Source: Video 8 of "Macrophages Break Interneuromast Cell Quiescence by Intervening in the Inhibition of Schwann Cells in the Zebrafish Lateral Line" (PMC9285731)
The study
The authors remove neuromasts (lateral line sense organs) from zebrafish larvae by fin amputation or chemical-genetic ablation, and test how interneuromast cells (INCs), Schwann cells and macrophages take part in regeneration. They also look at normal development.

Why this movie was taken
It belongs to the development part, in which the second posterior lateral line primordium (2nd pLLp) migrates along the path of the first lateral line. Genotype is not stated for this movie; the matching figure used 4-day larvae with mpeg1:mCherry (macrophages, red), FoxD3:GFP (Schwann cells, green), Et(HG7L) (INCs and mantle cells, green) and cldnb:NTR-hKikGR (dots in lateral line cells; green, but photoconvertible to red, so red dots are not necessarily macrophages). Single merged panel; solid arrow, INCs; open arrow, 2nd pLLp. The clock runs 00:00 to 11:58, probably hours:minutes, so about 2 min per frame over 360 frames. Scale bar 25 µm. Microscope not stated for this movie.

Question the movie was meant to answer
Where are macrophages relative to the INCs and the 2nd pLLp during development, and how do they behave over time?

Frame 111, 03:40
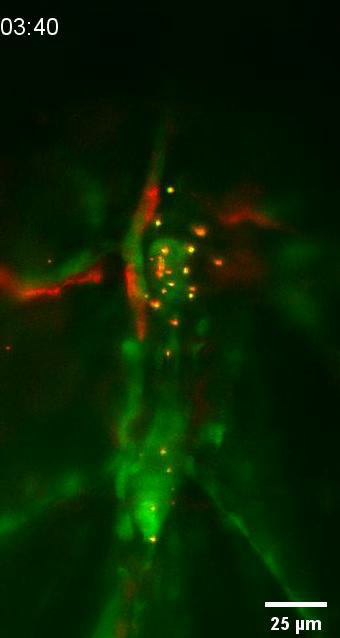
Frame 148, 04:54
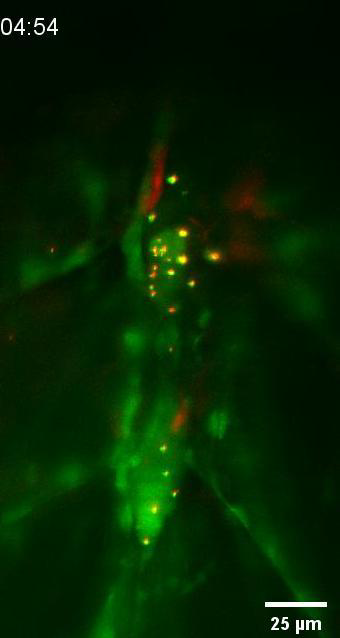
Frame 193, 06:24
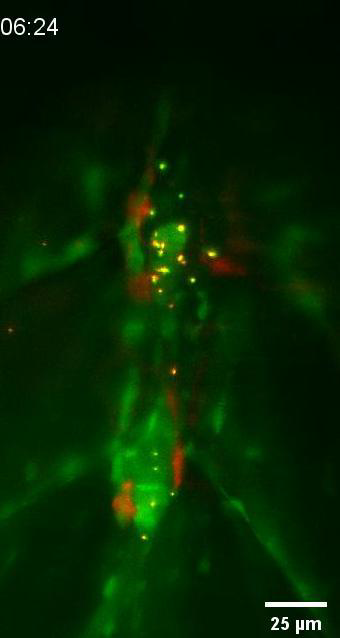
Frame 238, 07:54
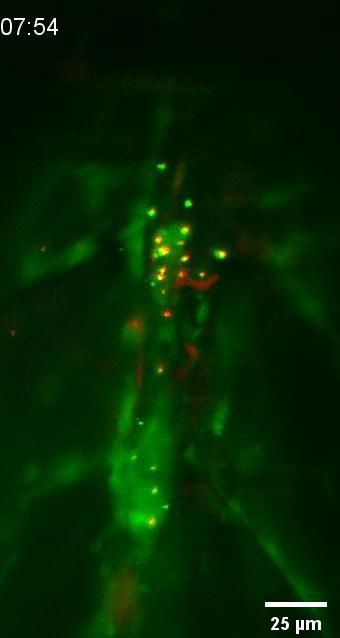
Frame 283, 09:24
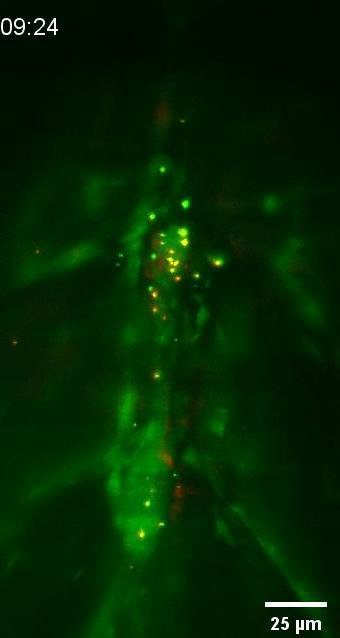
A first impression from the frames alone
A second, fast class of mpeg1-positive cell runs the whole lateral line path without settling. Seen: unbroken runs at 03:32-03:42 (about 170 µm, 17 µm/min) and 07:08-07:20 (about 185 µm, 16 µm/min) pass both lateral line groups, while branched macrophages in the same field crawl at about 3-9 µm/min. Established: 10-30 µm/min is fast for larval macrophages, and mpeg1 also labels other motile cells, such as skin metaphocytes. Inference: two cell types, or one type in a low-adhesion, confined mode. The background explains neither the speed nor the lack of stopping.

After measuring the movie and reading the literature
Fast immune cells dash along fish lateral line
In one zebrafish larva, elongated red immune cells dashed along the lateral line at about 15 µm per minute; of five dashes checked by eye three crossed the view and two paused, one of them turning back, which gives no support for a second kind of cell and resembles the macrophage "Flash" behaviour these authors already describe.

What cannot be settled comes first: with no second cell marker, no vessel marker and one frame per two minutes, this movie cannot say what kind of cell the runners are, nor how they move.

Macrophages visit the path shared by the first lateral line and the second primordium. The first reader saw red cells dash along it and proposed a second, fast class that never settles. Both cited dashes are real: about 170 µm in 10 minutes and 184 µm in 12. An automatic search found 17 chains of four or more frames against a mean of 0.66 after shuffling, with a median step of 15 µm/min. Removing doubtful chains and joining interrupted ones leaves 12 events on the strand, 5 starting upward and 7 downward. Five were checked by eye. Drift and repeated frames do not explain them.

Of those five, three crossed the view without a stop of six minutes or more. Two paused. One raced down to the primordium, slowed beside it in frames 301-303 and raced back; the other stalled between the two groups for 6-8 minutes and went on. So runners can stop, but none of the five was seen to branch or stay longer. A swap of two cells at the turn is unlikely, since only one such blob is seen, but is not excluded.

The speed test does not decide. The general tracker shows no clear second peak, yet it drops many fast steps, and 450 of its 543 steps lie below 4 µm/min while runs centre on 15. Two groups remain possible.

I favour one macrophage population with a fast guided mode, at about 65%. Confinement or low adhesion is untested. Metaphocytes are fast and mpeg1-positive, but the paper read describes compact skin cells from about two weeks of age; they are not excluded. Passive flow fits poorly with stopping and reversal.

The source paper has largely been here. In ablated larvae it sorts macrophages into Stay, Patrol and Flash, the last being swift one-way movement, and Figure 7C reaches about 18 µm/min. In Video5 I read two runners at about 8-14 µm/min; neither reversed. For this developmental movie it says only that macrophages visit the path frequently, and Figure S7 is static. What is left as new is small: Flash-like runs in development, with two pauses and one reversal, in one larva. Published macrophage averages near 2-3 µm/min show that these dashes are fast, without saying why.

A decisive test is imaging every 5-10 seconds in 3D with macrophage, metaphocyte and vessel markers, following runners beyond this field.

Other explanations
1. Separate mpeg1+ cell type such as metaphocytes (about 18%). For: highly motile and mpeg1+; no fast-to-branched switch seen here (0 of 5). Against: PMC7237208 describes compact amoeboid skin cells, seen from about 15 dpf; this larva is probably about 4 dpf (inferred from Figure S7) and runners are elongated along one track. Not excluded.
2. Cells carried or crawling in a vessel or lymphatic beside the nerve (about 10%). For: single narrow track; two runners in succession in Video5. Against passive flow: both directions, stall, reversal. Active crawling in a vessel is not excluded.
3. Several slow cells appearing in turn, or wrong links (about 5%). Against: one runner-sized blob per step and 17 chains versus 0.66 shuffled. For: 2-min sampling; the reversal could be a swap of two cells, though only one such blob is seen on the strand in frames 300-305.
4. Red lateral-line fragments or bleed-through (about 2%). Against: the hKikGR dots stay put in the kymographs.

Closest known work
Nearest: PMC9285731 (source, opened): Flash macrophages on the same line at the same speed, after neuromast ablation. Left as new: Flash-like runs in the developmental movie (12 events, 5 checked by eye), with 2 of 5 pausing and 1 of 5 reversing, in one larva.
PMC8115330 (opened): embryo macrophages switch shape within minutes; 2.2 to 7.8 µm/min and straighter under MMP inhibition; other site, slower.
PMC6413720 (opened): peripheral macrophages average 155.6 µm/h in steady state; averages only.
PMC5848073 (opened): macrophages patrol axons in uninjected larvae; other site, no such speed in passages read.
PMC7237208 (opened): fast amoeboid mpeg1+ metaphocytes in skin of older fish.
PMC7820375 (opened), PMC3780720 (opened): lateral-line macrophages or leukocytes after injury; no fast runs in passages read.

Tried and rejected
Automatic circle detection on Video5 failed; positions were read from the sheet in a check. The general tracker mislinks and undercounts fast steps, so neither its lack of a second peak nor its shape medians decide the question. The Video6 kymograph was swamped by the overlay. Searches found no closer open paper. In the first draft 'a reversible two-way highway' was too wide for one reversal in one fish and was narrowed.

